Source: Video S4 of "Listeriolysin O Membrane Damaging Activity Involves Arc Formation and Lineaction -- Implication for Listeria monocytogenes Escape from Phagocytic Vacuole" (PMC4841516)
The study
The authors use high-speed atomic force microscopy (HS-AFM) to film purified listeriolysin O (LLO), a cholesterol-dependent pore-forming toxin of Listeria monocytogenes, acting on artificial lipid bilayers on mica. They vary membrane cholesterol and pH. No cells are present.

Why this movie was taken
It is one of a set of close-up movies describing how LLO assemblies behave on the membrane over time. LLO at 500 nM, pH 5.6 buffer (20 mM MES, 100 mM NaCl, 1 mM EDTA), room temperature. The bilayer is DOPC/cholesterol, probably 4:1, but the exact mix is not stated for this movie. There is no fluorescent marker: colour shows surface height (dark = low, bright = high; full scale 13 nm). The bright structures are LLO complexes protruding from the membrane; the darkest areas are the membrane surface. Single panel, 150 nm wide, one image per 1 s. The green strip at the right edge is not explained.

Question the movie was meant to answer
Do the LLO complexes change in height, shape or position over time, and if so, how fast and in what manner?

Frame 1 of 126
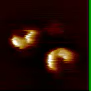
Listeriolysin O (LLO) has assembled here into two separate open arcs, standing on a cholesterol-containing bilayer that is otherwise largely bare. From other work on this toxin family, soluble monomers bind cholesterol through domain 4, then join side by side into arcs and rings. These begin as tall prepores, about 10-11 nm above the membrane. During insertion, helical bundles in domain 3 unfold into β-hairpins and the complex drops to roughly 7 nm, opening a pore lined by protein or, in an arc, partly by a lipid edge. *Listeria* uses such pores to escape the phagosome, whose acidity the pH 5.6 buffer resembles. By following height, shape and position each second, the experiment can test whether assemblies insert, grow, merge or move.

Both arcs span roughly 45-50 nm, including tip broadening, and neither closes into a ring. Their crests reach the upper part of the height scale, which suggests prepore-like subunits, though lower stretches leave mixed states possible. The membrane enclosed by each arc is not clearly lower than its surroundings, so I see no evidence of a perforation yet. The ragged arm of one arc may be flexing or loosely held, or disturbed by the scanning tip; one frame cannot separate these.

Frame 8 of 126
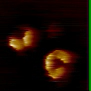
The larger LLO arc gains a curved segment at one free end, turning from an open hook into a nearly closed C. It keeps its shape for the first six seconds or so, then shows the extra stretch, roughly 20 nm long, within a single one-second image. At the roughly 2.5 nm subunit spacing known for this toxin family, that is several subunits at once. This fits a preformed short oligomer docking end to end better than steady monomer addition. Alternatively, the segment was already there but too mobile for the tip to resolve, and has now settled; the faint haze near that end keeps this possible. The remaining gap shows the assembly is still not a ring.

Both complexes also look lower in the last image, but the surrounding membrane darkens too, so a shift in height reference may contribute and insertion cannot be claimed yet. The enclosed membrane still shows no clear hole. The smaller arc keeps its position and shape, its raggedness merely fluctuating.

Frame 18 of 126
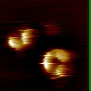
The larger LLO arc holds as a nearly closed C for these ten seconds. The segment gained earlier stays in place, as expected if it has bound end to end or settled, but neither end extends to close the gap. Since LLO is available at 500 nM, this probably means that few mobile oligomers of the right length and orientation reach the gap, or that the ends do not fit.

The dimming of both complexes noted earlier reverses within a few seconds. Insertion should not reverse, so that dip is better explained by a shifting height reference, and the tall crests still favour prepore-like subunits.

In the last image the newer segment turns ragged and streaked, as if it moved while being scanned. It may be loosely held, but streaks on the opposite crest make tip disturbance equally possible. The smaller arc briefly shows an inward hook at its ragged end, then loses it, so no lasting growth is established. No clear hole appears in the enclosed membrane.

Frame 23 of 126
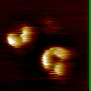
The newer LLO segment stays beside the larger arc but looks less like a continuation of it than like a separate short oligomer held at a loose joint. Over these five seconds the longer stretch of the arc keeps its curvature, while the segment alternates between a slanted and a more upright outline and blurs at times. In the last image it stands upright, with a lower notch where it meets the arc. This weakens the earlier reading of stable end-to-end binding: the two pieces may touch without their subunits being properly locked together. Because the outline swings back and forth, and scan streaks cross this region, pushing by the tip remains possible and lasting detachment is not shown.

The smaller arc keeps its two-lobed shape, and both complexes shift slightly together, so this is drift rather than diffusion. Neither shows a sustained height drop, and the membrane inside the larger arc still does not sink below its surroundings, so there is no evidence of insertion or an open pore.

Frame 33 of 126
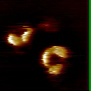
The short LLO segment stays tethered to the larger arc but does not lock into it. Over these ten seconds it swivels from upright to slanted, lies almost in line with the arc for a second or two, then sits offset again, just outside the arc's end. An oligomer free on a fluid bilayer would probably diffuse away within a second, so something holds it: perhaps a weak, imperfect contact between end subunits, or crowding against the arc. The repeated reversals support the loose-joint reading, though tip pushing could help drive them.

The longer stretch keeps its curvature, as expected if its subunits are firmly bound side by side. The smaller arc's ragged arm also tilts back and forth, without net growth.

A faint, low patch persists between the two complexes; it may be mobile LLO that the tip averages out, but its identity is unknown. The crests remain tall and the enclosed membrane shows no hole, so neither complex visibly inserts.

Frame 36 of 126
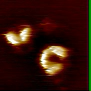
The short LLO segment keeps swinging at its joint with the larger arc. Within three seconds it moves from offset to almost in line, becomes offset again, then returns to form a continuous C. In the last image the junction looks broader and fuller than before, so the end subunits may be finding a better fit, but an equally aligned state has just been lost within a second, so locking is not shown. Just before this realignment, streaks cross the arc beside the joint. The arc's own end may therefore also be giving way, or the tip may be jolting both pieces.

The smaller arc's ragged arm again changes tilt without lengthening. Both complexes look taller at the end, but the bare membrane rises with them, so the height reference has probably shifted and the subunits need not have changed conformation. The membrane inside the larger arc does not sink below its surroundings, so there is still no visible sign of insertion or an open pore.

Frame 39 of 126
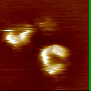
The larger LLO complex stays in line as a C for three seconds, longer than the aligned state recently lost within one, but its joint weakens rather than locks. The level along the joint falls from about 9 to 7 nm above the membrane while the arc's crest stays high, so the two end subunits are probably drawing apart, or moving too fast for the tip to follow, even though the outline looks continuous. Alignment alone therefore does not mean that the subunits have locked. The stretch on one side of the gap stays broad and even, whereas the stretch on the other side is streaked and slightly stepped against the arc's back, so its subunits may be shifting or yielding to the tip. The gap stays open.

The bare membrane rises steadily on the height scale together with the complexes, by about 3 nm, so this is again a change in height reference, not in LLO conformation. The membrane inside the C rises too, giving no sign of a pore.

In the last image the smaller arc's ragged arm leans further outward, but abrupt scan-line streaks cut across its top, so tip disturbance could explain this. The low patch nearby looks stronger mainly because of the raised reference; its return to the same place suggests locally confined material, perhaps LLO.

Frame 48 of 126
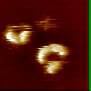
The joint in the larger LLO complex now gives way, so the aligned state did not lock. A notch opens within the first second, and by about four seconds the level between the segment and the arc's end has fallen from roughly 7 to 3 nm above the membrane. It stays below about 5 nm for the rest of the interval, so this is a lasting parting, not another swing. In the last image the segment stands upright and offset beneath the arc's end. The segment keeps about the same size and stays within a few nanometres, so it still behaves as one oligomer, with strong contacts inside it and a weak contact to its neighbour. Since it stays close even with a low gap, crowding or slow diffusion may hold it as much as direct binding.

The longer arc keeps its curvature, though its end near the joint may yield slightly outward. Tip pushing could contribute.

The membrane level rises, then falls, with the complexes following, confirming a reference shift. The enclosed membrane sinks no further than its surroundings, so no pore is evident. Streaks bridge the smaller arc's open side, but no lasting closure is shown.

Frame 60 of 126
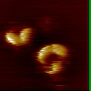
The short LLO segment now behaves as a separate oligomer beside the larger arc. It almost touches the arc's end about two seconds into this interval, then a gap opens and persists to the last image, longer than earlier separations. It still tilts, blurs and sharpens from second to second without diffusing away, so something other than a firm end-to-end bond probably holds it: crowding, friction with the underlying support, or a flexible contact too low to resolve. In the last image it looks hooked, perhaps its own curvature, though scan streaks could create that outline.

The longer arc keeps its shape, but a faint step at its crest may mark a joint between two stretches.

Both complexes dim at the end. The membrane also darkens, and a simultaneous drop in two unconnected assemblies suggests a reference or force change rather than insertion. The enclosed membrane shows no distinct pore. The streaks across the smaller arc's open side have gone, confirming that it did not close.

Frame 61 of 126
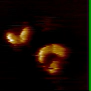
The detached LLO segment moves again within this one second, but neither rejoins the larger arc nor diffuses away. The hook seen a second ago is gone. The segment is now compact and cut by a dark band a few scan lines thick, with its lower part displaced relative to its upper part. It more likely shifted or was pushed during scanning than broke in two, so the hook was probably not its fixed curvature.

The longer arc keeps its curvature. The step at its crest recurs in the same place, which makes a joint between two preassembled stretches more plausible, though both sides hold together.

Membrane and complexes dim together, so this is again a reference shift rather than insertion. The membrane inside the arc stays slightly above its surroundings, perhaps because of tip broadening or mobile LLO, so no pore is visible. The smaller arc keeps its two-armed shape.

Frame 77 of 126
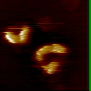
The larger LLO arc may now be loosening at its crest, while the detached segment stays nearby without rejoining. The crest step recurs and sharpens into a notch between two stretches, strengthening the idea that this arc was built from two preassembled oligomers. In the last image the stretch on the open side swings outward and the arc flattens, as though hinging there. That opening appears within the last three seconds, so it could still be transient or tip-driven; streaks had already cut across that end about eleven seconds earlier.

The short segment blurs, briefly curves around the gap as if completing a C, then turns steeper and finally lies compact and further from the arc's ends. Its curved outline midway makes intrinsic curvature more plausible than I allowed earlier.

Both assemblies brighten and then partly dim together, with no lasting drop and no hole in the enclosed membrane, so insertion is still not evident. Streaks again cross the smaller arc's mouth without showing closure.

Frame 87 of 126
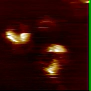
The larger LLO arc comes apart, the first lasting loss of structure in this movie. The flattening noted earlier had reversed within two seconds, so it was a transient flex. About five seconds into this interval the arc splits close to the crest step within a single image, leaving a ragged end and an isolated remnant of the stretch away from the gap. One second later that remnant has fallen from over 9 nm to less than 3 nm above the membrane, and it does not recover. The stretch on the gap side survives as a roughly 30 nm piece, supporting the idea that two oligomers met at a weak joint.

The lost subunits probably desorbed or became too mobile for the tip to resolve, perhaps explaining the faint, low haze where they stood. Inserted toxins of this family stand about 7 nm tall (PMC5381700, PMC9884259), so ordinary insertion fits poorly. However, in the companion membrane-disruption movie a tall piece also gives way within one to two seconds to a rim only about 2 nm high, so a low membrane-bound state cannot be excluded. Abrupt scan-line edges mean the tip may have triggered the break.

The short segment stays nearby, and no hole appears. In the last image, the smaller arc's ragged arm is cut off along a scan line, so its loss is unproven. Tall material, perhaps LLO, appears at the field's edge.

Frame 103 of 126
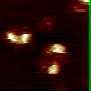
The damaged larger LLO complex neither regrows nor breaks down further: for sixteen seconds its two remaining pieces stay roughly 30 nm apart, centre to centre. The lost subunits do not return, so that loss now looks lasting. Both pieces rock and change outline, but neither rejoins nor diffuses away. At this separation direct binding is unlikely, so drag from the support or a partly anchored lipid contact probably restrains them; the low haze between them might be mobile LLO.

The smaller arc's ragged arm is back within three to six seconds, recovering in steps, so its earlier cut-off was not subunit loss. It then shortens and streaks, and is again truncated in the last image, consistent with a flexible end that the tip loses intermittently.

The pieces of both main complexes stay tall over a dark membrane, about 10-12 nm above it, with no sustained drop or hole, so persistent prepore-like fragments remain likelier than inserted pores. The material at the field's edge reaches a similar height, about 12 nm, and stays in view for about eleven seconds. It then shrinks back to the border within a few seconds, leaving low, streaky material beside it. This is probably another loosely held LLO assembly, which may be moving out of view or starting to lose height.

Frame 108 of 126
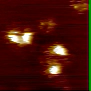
The two LLO fragments of the larger complex stay apart and keep their sizes for these five seconds, so neither rejoining nor further loss of subunits is evident. Short streaks appear between them, strongest about one second in, and change from image to image. Mobile LLO crossing the gap faster than the tip can follow probably produces these, though a swinging fragment end or tip disturbance could do the same.

The low patch between the complexes now shows a broken, roughly 25 nm wide outline around a lower centre, hinted at two to three seconds earlier. This favours a small, loosely held LLO assembly over shapeless debris, but it stands only about 3-5 nm high even at its peaks, less than the roughly 7 nm expected of an inserted complex, so I would not call it a pore.

The smaller arc keeps both lobes while its ragged end streaks and recovers. The tall material at the field's edge is gone from the first second, and a low, streaky patch, mostly below 6 nm, stays where it stood. The assembly may have dropped in height or slipped out of view, leaving mobile LLO behind; the border prevents a choice. Membrane and fragments brighten together at the end, again a reference shift rather than a conformational change.

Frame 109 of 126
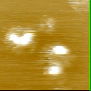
The LLO fragments keep their places and do not visibly rejoin or lose subunits in this second. The sudden brightening is not a conformational change: the whole bare membrane jumps to mid-scale at once, far more than a bilayer could rise, so the height reference or display offset has shifted. The crests now saturate, so this image cannot show whether subunits are in the tall or the lowered state. The apparent filling-in of the smaller arc is also uninformative, although its two arms still meet in a V.

The raised baseline makes faint material easier to see. Irregular streaks still occupy the space between the two fragments, mainly on the side where the lost stretch stood, consistent with mobile LLO or a swinging end, though tip instability remains possible. The low patch between the complexes has lost its broken outline and is now a one-sided smear, so my reading of it as a small assembly is weaker; mobile LLO fits as well. No hole appears in the membrane.

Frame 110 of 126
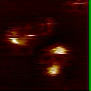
The LLO fragments of the larger complex stay tall and in place, while the smaller arc is disturbed again. The membrane returns to its low level within one second, confirming that the previous jump was a reference shift. Both fragments' crests, no longer saturated, still lie high above it, so neither shows the drop expected on insertion.

The smaller arc keeps one tall arm, but the other is reduced to a lower remnant beneath a single bright scan-line streak. Its subunits may have swung, detached or been pushed aside while being scanned. The remnant's intermediate height could hint at lowered subunits, but the abrupt scan-line edges and this arm's earlier recoveries make a flexible, intermittently lost end more likely. Lasting loss is not shown.

Low, faint material again outlines a darker centre where the larger arc's lost stretch stood. This fits mobile LLO or loosely held oligomers, but the darker centre is too indistinct to call a pore.

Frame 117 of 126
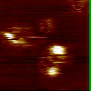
The smaller LLO arc now divides into a mobile tall part and a lower part that stays put, the best hint so far of subunits in a lowered state. The tall arm shrinks and vanishes within two seconds, leaving a roughly 20 nm patch of intermediate height near the V's base. This patch persists while tall material appears on its other side, broadens, and in the last second is replaced by a tall piece back on the original side. The same oligomer may have swung across and back, or different pieces may be involved; scan-line edges leave tip pushing possible.

I was too quick to favour an intermittently lost end for the low remnant: it persists beside tall LLO in the same images, so a reference shift cannot explain it. Prepore-to-pore insertion is plausible, but averaged mobile LLO could look similar, and no hole is visible.

The larger complex's fragments stay tall and separate. Streaks strengthen between them, probably mobile LLO, although the membrane reference also rises at the end.

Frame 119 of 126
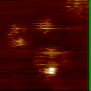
The larger LLO complex loses its second tall stretch. The surviving arc piece is still tall at one second, then by the next has given way to a patch of roughly intermediate height, slightly displaced. The tall piece beside the smaller arc goes in the same second, leaving its low remnant. The short segment stays tall, though it narrows, so a reference shift cannot explain these losses.

Prepore-to-pore lowering could produce this, but the patch is streaked and may be lower than the roughly 7 nm expected of inserted LLO. Desorption, leaving mobile LLO behind, fits as well, and two losses in one scan make a tip disturbance a real possibility. One image does not show lasting loss.

Low, streaky material now partly outlines a darker centre between the remnant and the short segment, near the footprint of the original C. Some subunits I thought had desorbed may therefore remain, lowered or loosely held. The centre is no clearer than bare membrane, so a pore is not shown.

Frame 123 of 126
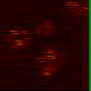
The last tall LLO piece, the short segment of the larger complex, now loses its height too. It stands tall for one more second, shrinks to a thin high edge in the next, and is then only low, streaky material. The arc piece and the tall part of the smaller complex do not return over these four seconds, so those losses now look more lasting. The membrane also darkens slightly, but the pieces went one after another, so a reference shift alone cannot explain them.

Low material still outlines the footprint of the original C. The patch between the complexes repeatedly shows a rim around a darker centre, which revives my small-assembly reading. This favours subunits lowered in place over complete desorption, as in prepore-to-pore insertion. However, the rims seem to stand only a few nanometres high, less than the roughly 7 nm expected, so tip compression or averaged mobile LLO remains possible. The centres do not clearly sink below bare membrane, so open pores are not shown.

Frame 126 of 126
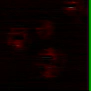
All the LLO now stays low: no tall piece returns in these three seconds, so the height losses look lasting, not a brief tip disturbance. Low material, at most about 3-4 nm above the membrane, persists at the sites of both original complexes and at the patch between them, although its outlines change every second. Retention at the same sites favours subunits lowered in place, as in prepore-to-pore insertion, over complete desorption. In the companion membrane-disruption movie, too, a tall piece is replaced by a low, streaky rim that stays. Loosely held LLO compressed or blurred by the tip remains possible, since the heights are below the roughly 7 nm expected, and some subunits may have left. The membrane darkens strongly too, so the final dimming itself is mainly a reference shift.

The smaller complex's remnant keeps a broken rim, roughly 30 nm across, around a lower centre through these seconds. That centre lies at the level of the bare membrane, and only in the last image does it look slightly darker, by about 0.3 nm. The membrane then sits at the bottom of the scale, so a deeper hole could not be displayed. This is the best pore candidate so far, but a similar dark slot beside a streak at the field's edge suggests tip feedback could create it, so an open pore remains unproven.

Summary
Listeriolysin O (LLO) monomers bind membrane cholesterol and join into arcs and rings. In this toxin family, these stand about 10-11 nm tall as prepores, then drop to about 7 nm as β-hairpins insert (PMC5381700, PMC4381977). Here two open arcs, about 10-12 nm tall, begin on a largely bare bilayer beside a low patch. By 7 s a short segment turns the larger arc into a nearly closed C. It swings at a loose joint for about half a minute, parts between about 39 and 42 s, and stays nearby. The larger arc flexes at a crest step near 76 s and breaks there at 81-82 s, leaving two tall fragments. A further tall assembly at the field's edge is replaced by low material at about 103 s. The smaller arc keeps its V shape, with a ragged arm, until about 109 s, when that arm is first reduced to a lower remnant. Between about 117 and 122 s the remaining tall pieces lose height one after another or together. Low material, about 2-4 nm high, stays at the same sites to 125 s. No ring closes, and no open pore is established.

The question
The movie answers this partly. Shape changes clearly: segments swing, part and disappear within one to a few seconds, while some stretches keep their curvature for over a minute (frames 8, 36, 40-43, 77, 82-83). Position changes little: pieces shift by nanometres but do not diffuse away. Height falls late and stepwise, each piece from about 9-11 nm to below 5 nm within one to three seconds, and after the last losses nothing tall returns (frames 119-126). One remnant of the smaller arc first stands at about 5-6 nm for several seconds (frames 112-118), close to the height expected of a pore. Unequal losses within single images (frames 117, 119) rule out a reference shift as the sole cause, unlike the brightening in frame 109. A companion movie, described by the authors as bilayer destruction, shows the same change: a tall piece gives way within one to two seconds to a low, streaky rim, while a neighbouring low ring widens. Lowering of prepores into a membrane-damaging state is therefore the best reading, but the low apparent heights, possible tip forces and absence of a clear hole leave the mechanism unproven.

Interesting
1. LLO arcs may be built from short oligomers with weak joints. The segment pivots and parts, and the larger arc breaks close to its crest step, a dip of 2-3 nm visible for half a minute beforehand. I am moderately confident about the joints, less about their origin. Repeating at several tapping forces would separate intrinsic flexing from tip pushing; disulphide-locking neighbouring subunits should stop it.

2. Separated tall fragments stay close instead of diffusing away, although prepores of a related toxin are highly mobile at room temperature (PMC4381977). Support drag, crowding by mobile LLO or partial lipid anchoring could restrain them. Confinement is clear, its cause unknown. Softer or cushioned supports, and washing out free LLO, would test it.

3. Separate assemblies lose height within about twenty seconds of each other, and their remnants resemble the low patch present from the start, which may be an already lowered assembly. Insertion could spread through a shared membrane change, or the tip could trigger it: pressing on prepores of the related perfringolysin O can force their collapse (PMC4714976). Confidence in a common trigger is low. An LLO mutant locked as a prepore should keep its height under gentle imaging if this is insertion; leakage measurements on bilayers spanning holes would test for pores.

